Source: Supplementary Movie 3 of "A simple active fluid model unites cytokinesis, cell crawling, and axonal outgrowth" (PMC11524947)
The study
The authors gather published recordings of dividing cells, crawling cells, migrating neurons and elongating axons, measure how material moves inside them, and fit these velocity profiles with a biophysical model of force, viscosity and adhesion.

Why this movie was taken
It is a reprocessed side-by-side display of two earlier recordings. Upper right, "Neuronal Migration": a rat cerebellar granule cell expressing alpha-actinin-GFP, used to track actin filaments (He et al. 2010); it opens with a grey transmitted-light (probably DIC) image. Below it, "Axonal Elongation": a chick sensory neuron labelled with MitoTracker, so bright spots are mitochondria; docked ones are used to track the axonal framework (Miller and Sheetz 2006). Both fluorescent signals are white on black. The bottom row shows a static kymograph of each (distance across, time downwards; bars 20 µm; arrows 10 min for migration, 20 min for elongation). The bar beside the cells is unlabelled; frame interval and total duration are not stated.

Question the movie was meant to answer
How does labelled material move along the length of each type of neuron, and how do the two compare?

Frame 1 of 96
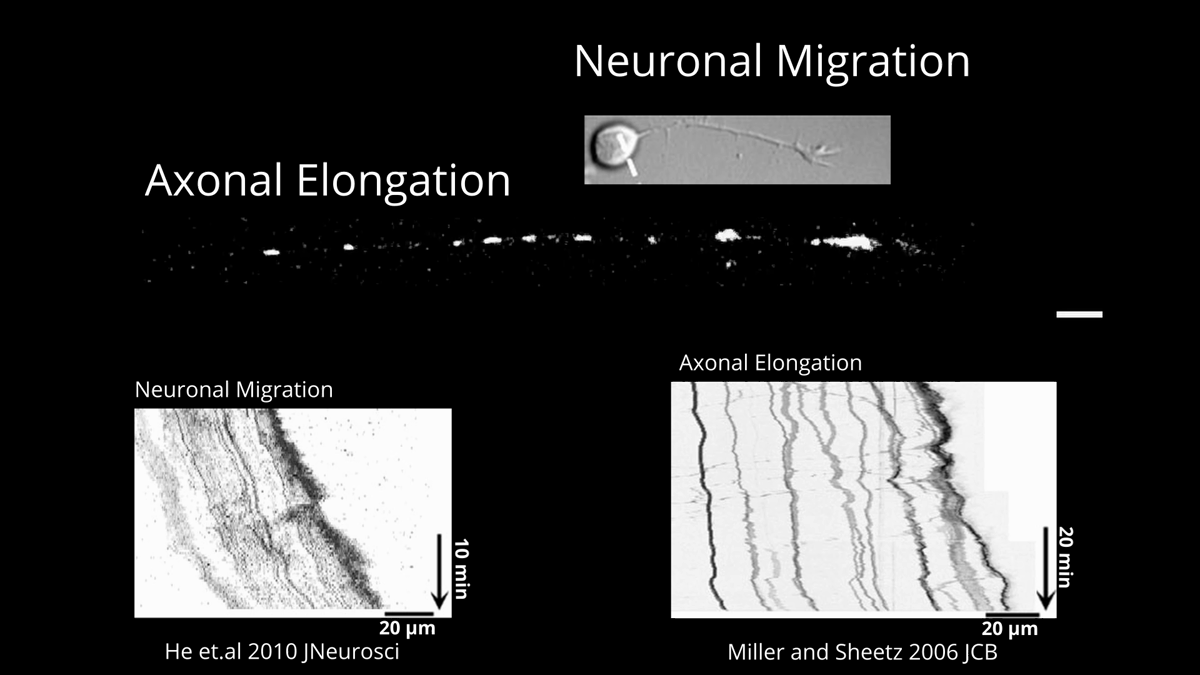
Two neurons are being compared that use much the same machinery, a growth cone pulling on an actin and microtubule framework, for different ends. A migrating granule cell must bring its cell body along, whereas a growing axon lengthens while its proximal part stays largely behind. In other work, growth cone adhesions and myosin II generate traction, and how far that pull moves material rearward of the tip depends on the framework's viscosity and its grip on the substrate.

The granule cell is polarised now: its rounded soma sends out one long, thin leading process ending in a growth cone with splayed, finger-like protrusions. This is transmitted light, so alpha-actinin-GFP, which binds crosslinked actin, is not yet visible. In the sensory axon, MitoTracker picks out mitochondria spaced along the shaft, with the largest cluster toward the distal end, probably in or just behind the growth cone. Docked mitochondria should report movement of the framework itself, while motor-driven ones would run past them.

One frame shows no motion, but the kymographs preview it: actin tracks advance together along the granule cell, whereas docked mitochondria shift little proximally and more toward the axon tip. That suggests bulk translocation in one and graded stretching in the other.

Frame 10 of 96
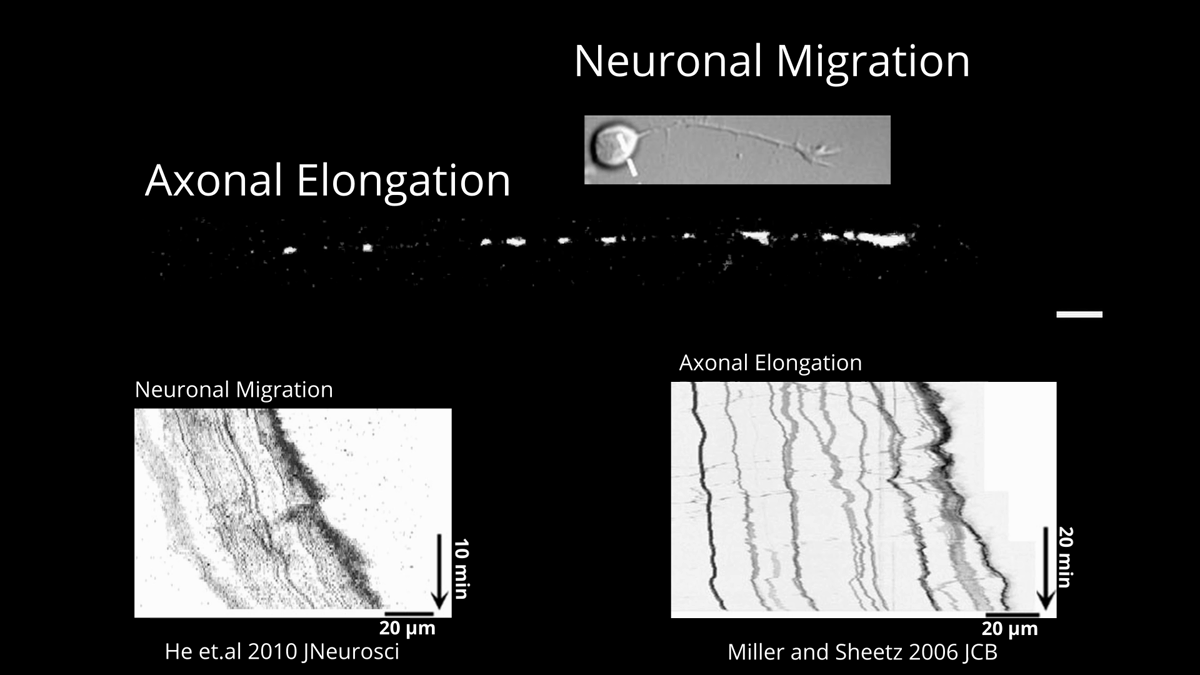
The sensory axon's framework is advancing almost as a unit, with slight stretching along it. Its mitochondria keep their order as they drift steadily toward the growth cone; the two most proximal move a little over half as far as most of those further along, and the spacing between the two ends widens slightly. An off-axon speck stays put, which argues against stage drift. Such shared, slow movement fits docked mitochondria carried by the microtubule and actin framework better than independent motor transport. The terminal cluster advances with the shaft, so the growth cone is probably pulling, with the force reaching far back because adhesion there resists only partly. Pushing or sliding from within the shaft could also contribute.

My first note understated proximal movement: over this interval translocation outweighs stretching.

The granule cell's transmitted-light view is identical throughout, with even its protrusions fixed, so it is probably a held still and says nothing yet about migration.

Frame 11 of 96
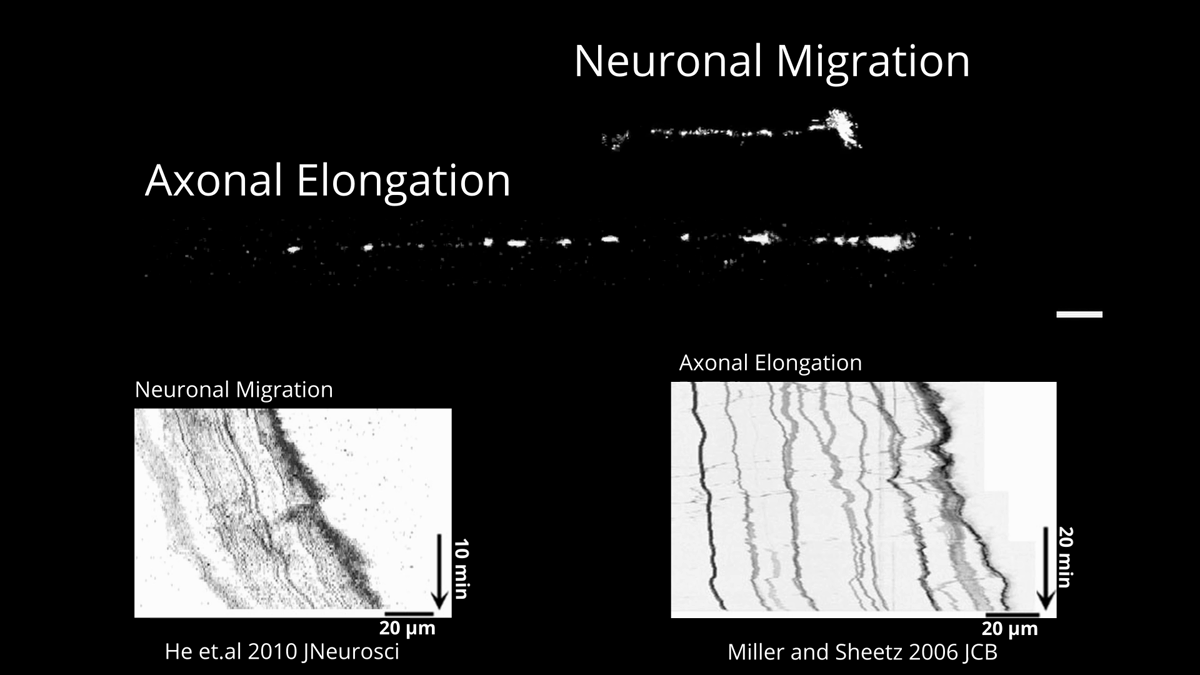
The granule cell concentrates its alpha-actinin, and presumably crosslinked actin, at the front. The display has switched from the transmitted-light still to alpha-actinin-GFP, so this is a newly revealed distribution and not an assembly event. The growth cone carries a broad, dense accumulation, the leading process holds a beaded line of small patches, and the soma shows only a faint patch, probably part of its cortex. Alpha-actinin bundles actin and, in other cells, links it to integrin adhesions, so a rich growth cone fits a site able to build traction. The signal does not measure force, and GFP brightness also depends on local thickness and contrast.

The patches along the process now provide landmarks for asking whether actin moves with the growth cone. The process looks straighter and its tip lies further forward than in the still, but the two views may differ in time or alignment, so that is not evidence of advance.

The axon's mitochondria barely move, consistent with slow framework transport.

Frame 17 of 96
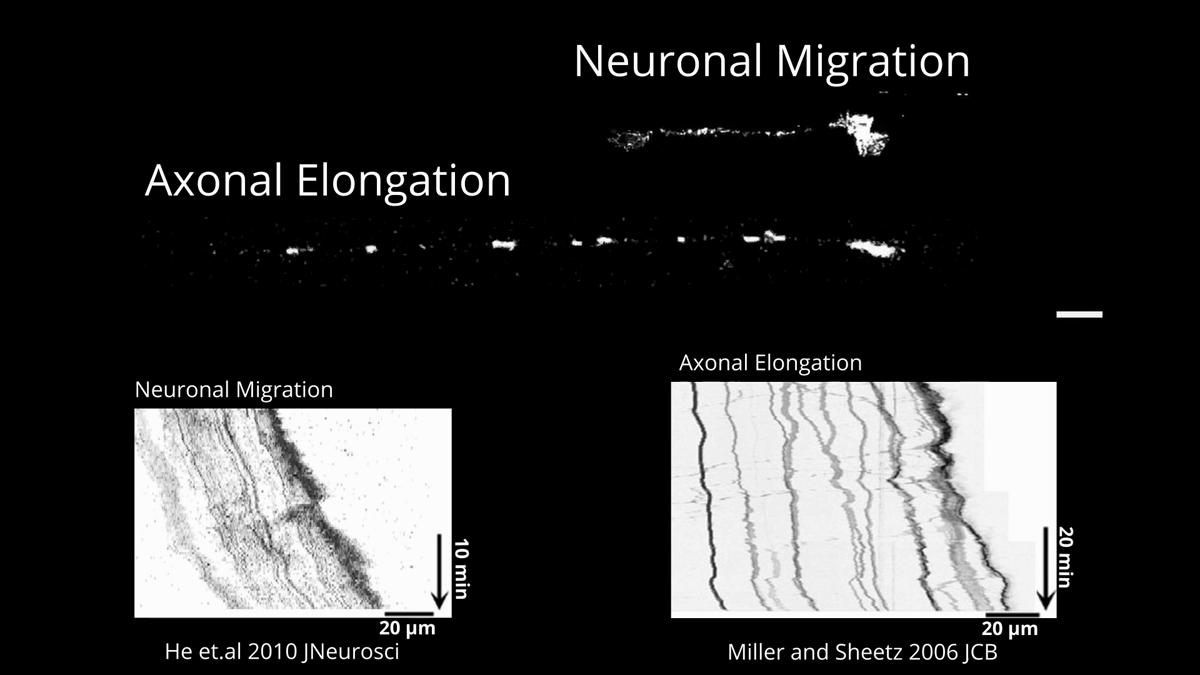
The granule cell is now visibly migrating, with the whole cell moving forward but its front leading. The growth cone advances about half its own length and reshapes as it goes, its alpha-actinin shifting into a forward, side-lying lobe. The patches along the leading process and the soma follow in the same direction, but less far. This fits crosslinked actin being carried along as traction at the cone draws the process forward and stretches it. Some of the tip's gain is probably fresh protrusion, since lamellar remodelling also moves signal.

The sensory axon has stopped advancing as a unit. Its terminal mitochondrial cluster slips slightly rearward, the two most proximal mitochondria hardly move, and several in the middle edge forward. The distal framework has probably relaxed during a weak or paused pull. Small mitochondria just behind the cluster disappear from that stretch, and at least one appears to move rearward to the next group, possibly by motor transport, so not every mitochondrion here reports the framework.

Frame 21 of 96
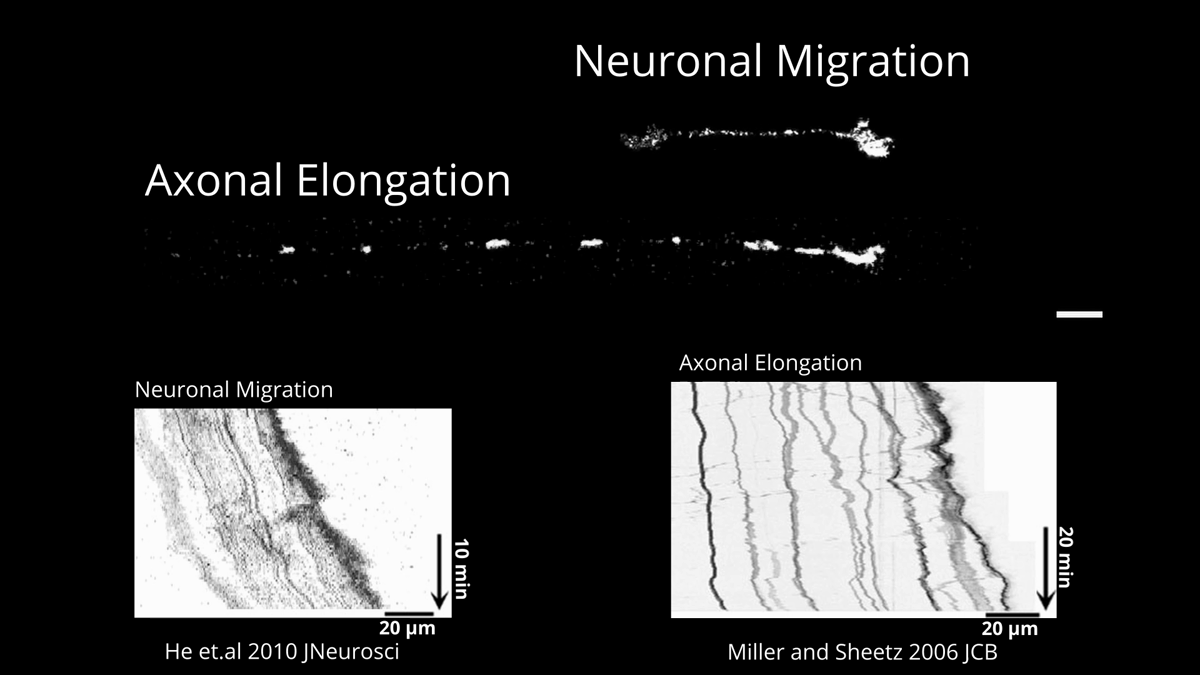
The sensory axon is now retracting rather than simply pausing. Its terminal mitochondria lose the most ground, while most docked mitochondria along the shaft, even the most proximal, slip back a little. An off-axon speck stays put, so the framework itself has probably recoiled. Weakened growth cone grip, or contraction outpacing traction, would both let a tensed axon shorten like this, most strongly near the tip. The terminal cluster also draws out rearward and leaves a separate segment between it and the shaft, perhaps mitochondria moved by motors or left behind as the cone reshapes. Near the end the cluster's front recovers slightly. Two mid-shaft mitochondria merge, too close together to use as framework markers.

The granule cell moves differently. Its soma keeps advancing while the growth cone's front holds, then edges forward, so the cell body is catching up and the cell shortens slightly. Alpha-actinin now extends continuously from process to cone, and the cone is more compact. Rear contraction or recoil of the stretched process could carry the soma forward.

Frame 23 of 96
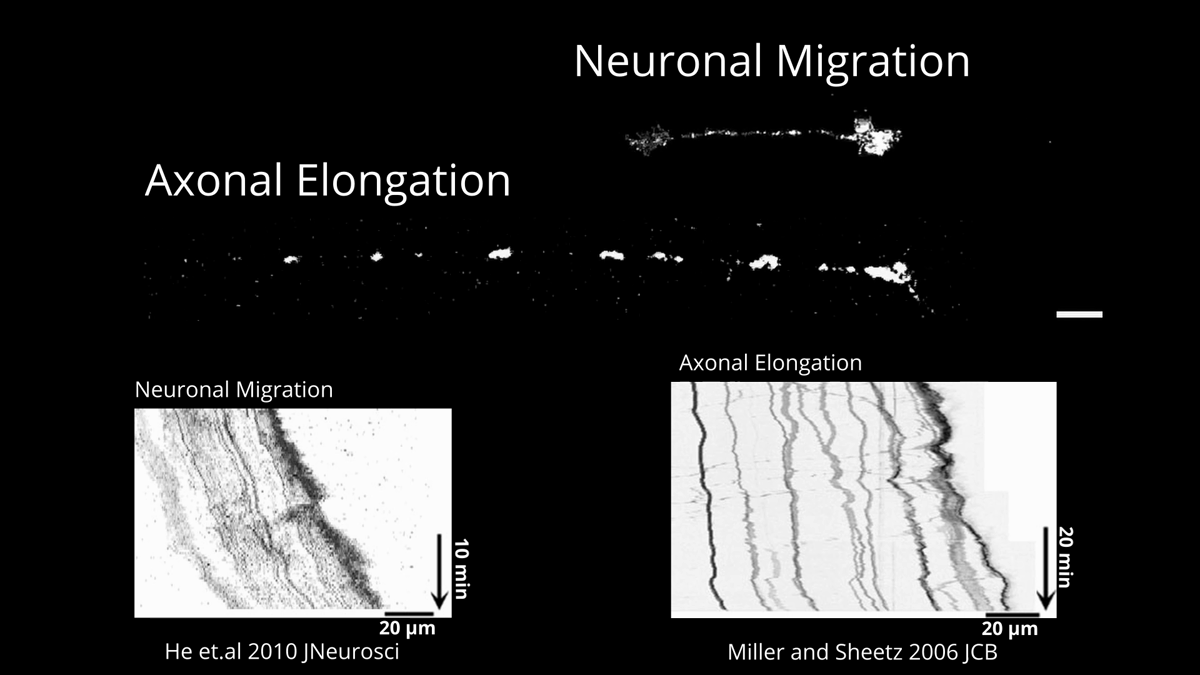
The sensory axon has switched from recoil to renewed advance. The reversal comes abruptly: the docked mitochondria first hold nearly still, then the terminal cluster jumps well past its earlier position while proximal markers gain much less. Gains in mid-shaft are uneven, and identities there are uncertain. The whole row also shifts sideways and the noisy background changes extent, so a time gap or reframing may exaggerate the jump; the changed spacing is safer evidence that the distal framework lengthened. A regained growth cone grip probably explains it. The segment behind the cluster vanishes as the next group stretches rearward, suggesting some mitochondria moved there. New small mitochondria later occupy the stretch, and faint specks reach beyond the cluster, perhaps entering the cone.

The granule cell now advances more evenly. Soma, alpha-actinin patches and cone front move forward by similar small amounts, so catching up has given way to near-bulk translocation. The cone's forward lobe spreads while a side lobe lags behind, consistent with continued actin remodelling at the front.

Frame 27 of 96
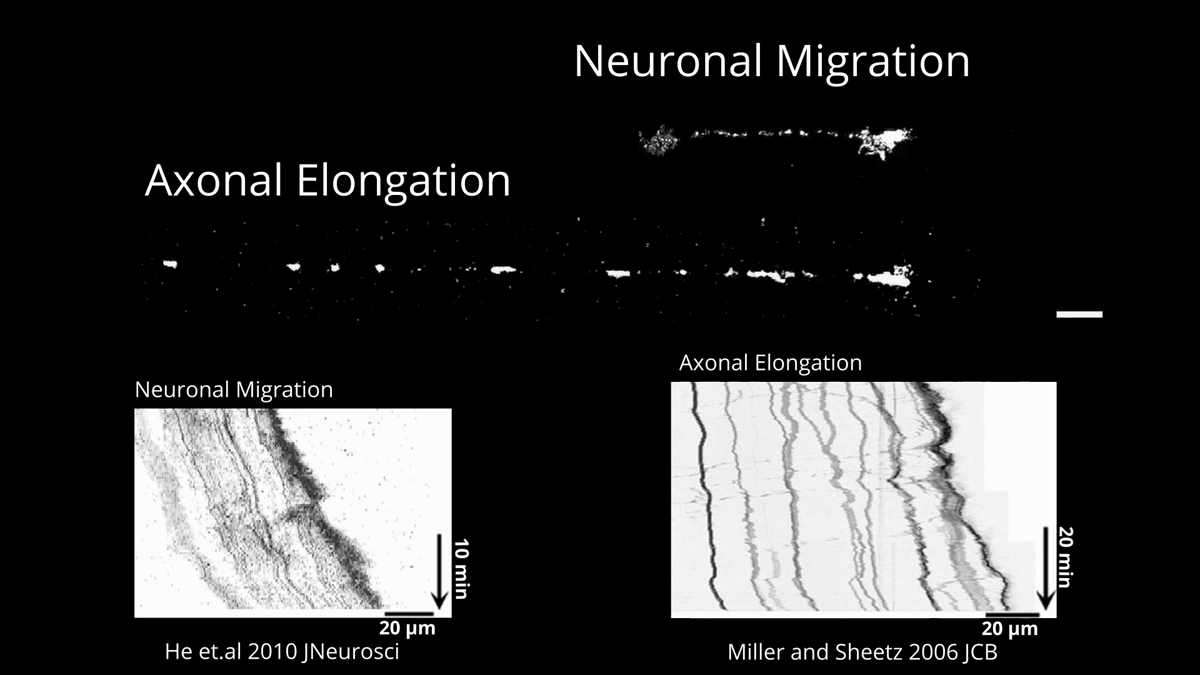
The granule cell keeps translocating almost as a whole: soma, process patches and cone front advance by similar amounts, the front gaining only slightly more. Its cone loses the lagging side lobe and concentrates alpha-actinin in a narrower, forward-pointing wedge, although thin spikes still point out from the opposite side. Actin is being reorganised toward the direction of travel, probably by new protrusion coupled with disassembly or retraction of the lobe.

The sensory axon shows little net elongation. Docked mitochondria edge forward a little, but the terminal cluster's front holds. The bowed shaft straightens sideways while an off-axon speck stays put, which fits tension along the axon or loosened shaft adhesion, and may itself account for some of that small shift.

Motor transport now stands out against this slow framework. A small mid-shaft mitochondrion appears to move toward the soma and pass a docked neighbour, though its identity between frames is uncertain. Another bright one appears at the proximal end, direction unknown. The group behind the terminal cluster spreads into several pieces, making it a poor framework marker.

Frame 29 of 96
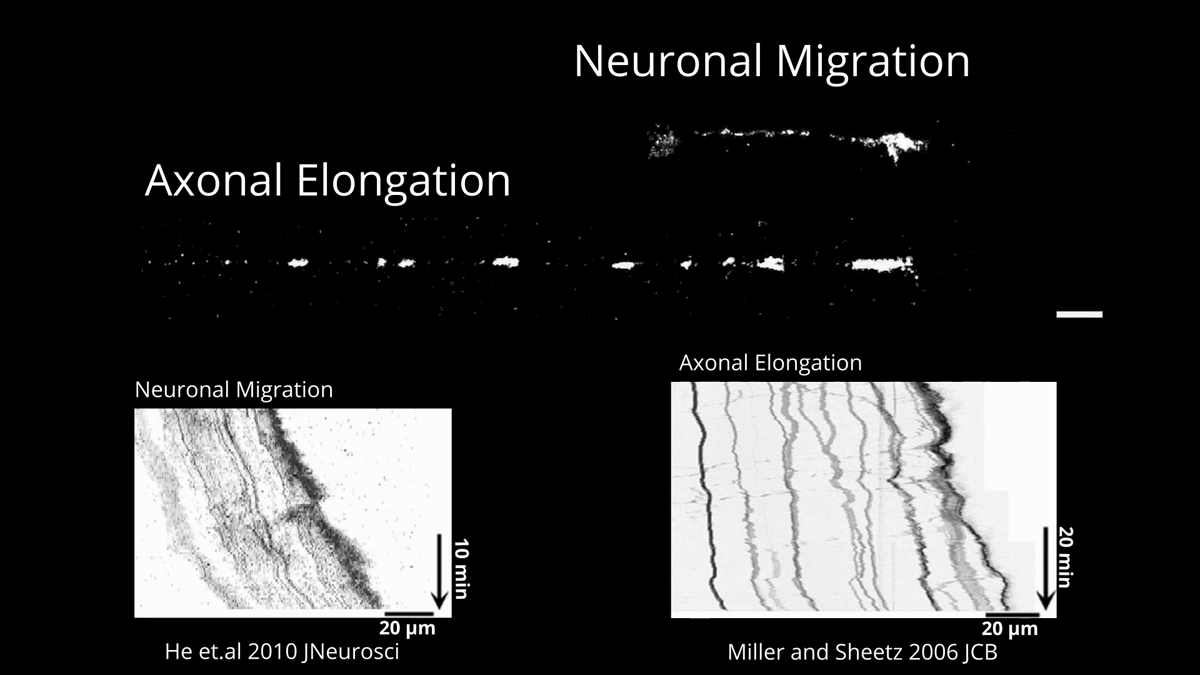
The proximal mitochondrion whose direction was unknown is now revealed as probable anterograde cargo. It moves toward the growth cone while its docked neighbours barely shift, which fits kinesin transport along microtubules rather than framework movement. It is then lost, either out of focus or among the next mitochondria, where one marker also disappears and a neighbouring pair forms. Most docked mitochondria creep forward slightly and the front of the terminal cluster scarcely gains, so the axon elongates little. The cluster extends rearward and takes in the small mitochondrion behind it, while the dispersed group closer to the soma becomes compact again. The row also swings sideways in one step, furthest at its distal end, while specks beside the axon stay in place, so the distal shaft itself has probably been pulled to a new line by its cone.

The granule cell's front is leading again: its cone gains clearly more than its soma. A sparser stretch of alpha-actinin opens behind the cone, perhaps from stretching or local actin loss. The cone sends a narrow extension forward but keeps a side-pointing spike.

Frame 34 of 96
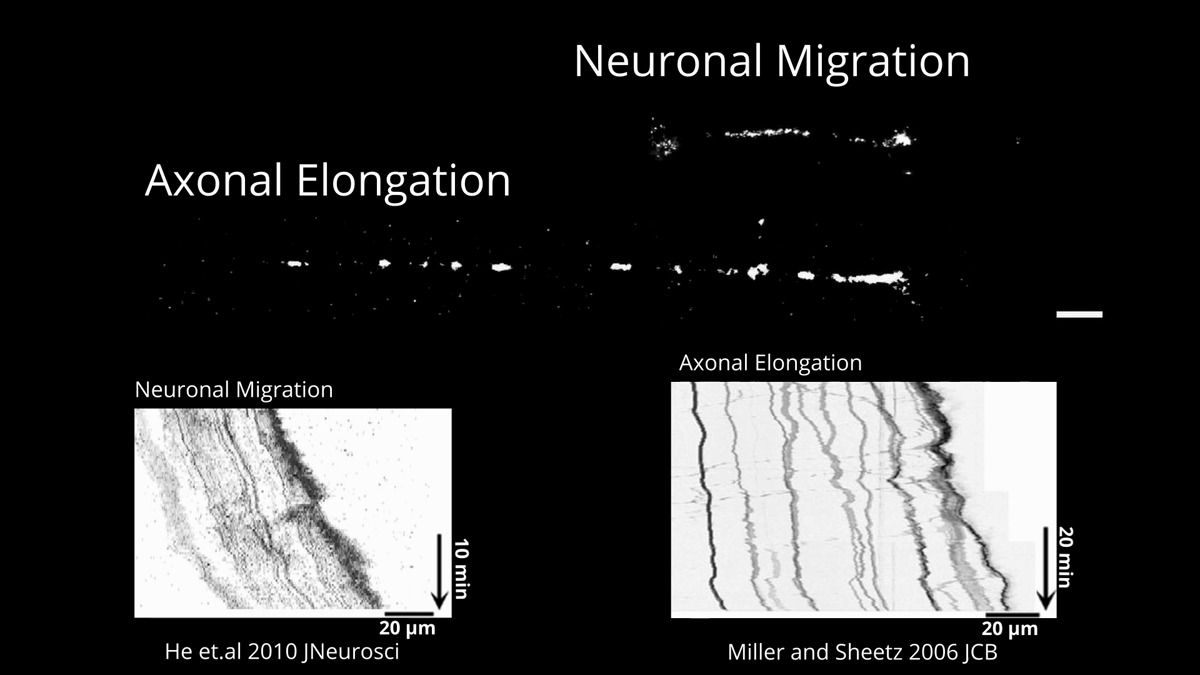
The sensory axon is recoiling again. Its terminal mitochondrial cluster slips rearward, the group behind it loses similar ground, and loss shrinks along the shaft to almost nothing at the most proximal docked mitochondria. This gradient fits release of distal tension with adhesion limiting how far the recoil spreads. The distal shaft also swings sideways while the off-axon speck and proximal row stay put, so it has probably bent as its cone loosened or pulled off-axis. Specks briefly fan out obliquely from the cluster, perhaps material entering the cone. The cluster stretches rearward and a separate segment appears behind it, of uncertain origin. Small mitochondria come and go between docked ones, consistent with motor transport.

The granule cell nearly pauses. Its cone first withdraws its side lobe and extends a forward point, then withdraws that too, leaving a smaller alpha-actinin accumulation whose core barely advances while the soma creeps forward. The cone has probably lost protrusive actin or adhesion, and may soon limit traction.

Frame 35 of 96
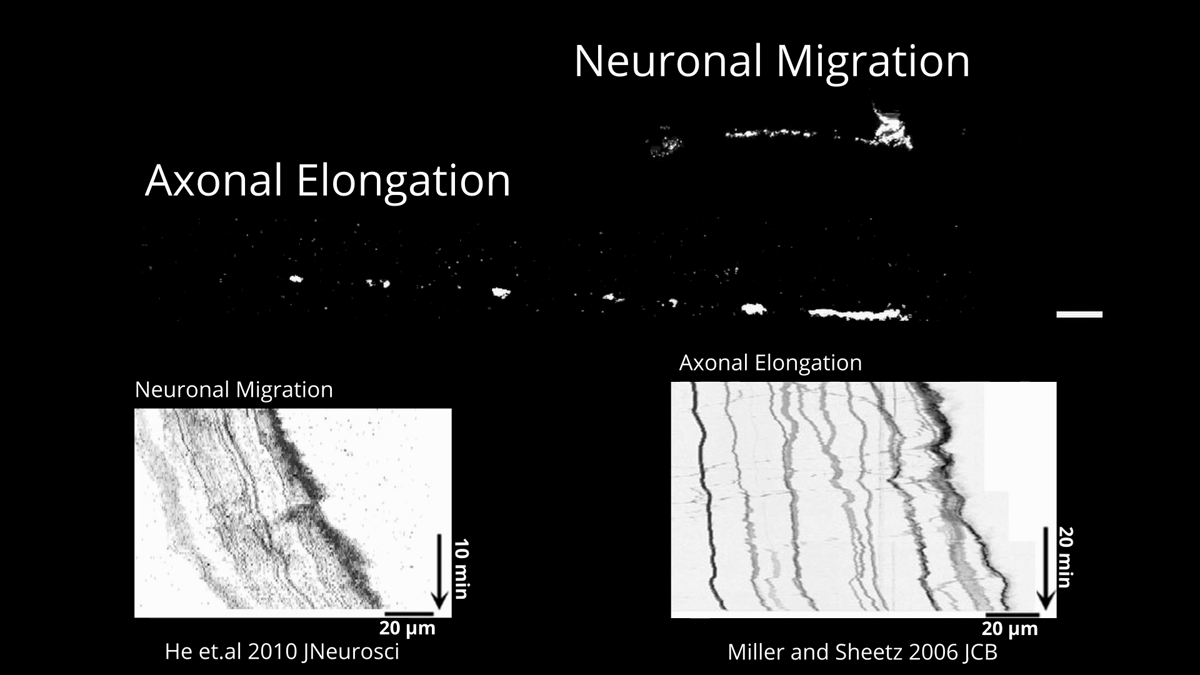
The granule cell has abruptly rebuilt its growth cone. The small alpha-actinin accumulation becomes a broad one with a side-pointing spike, while soma and process signals do not brighten, so this is not a general contrast change. The cone has probably re-spread with new crosslinked actin, though more of it may also have come into focus. Its front barely gains and soma and process hardly move: the cone widens sideways and rearward without yet pulling the cell forward. My previous note's suggestion of failing traction now looks premature.

In the sensory axon, the most proximal docked mitochondrion keeps its position along the shaft, several mid-shaft and distal ones sit slightly rearward, and the cluster's front holds, so there is no net elongation. The group behind the cluster has become continuous with it, probably by mitochondrial spreading or motor transport. The whole row swings sideways in one step, more than twice as far at its distal end as at its proximal end. That gradient fits a shaft being bent or swung by its cone. Off-axon specks are too faint here to exclude some reframing or a time gap.

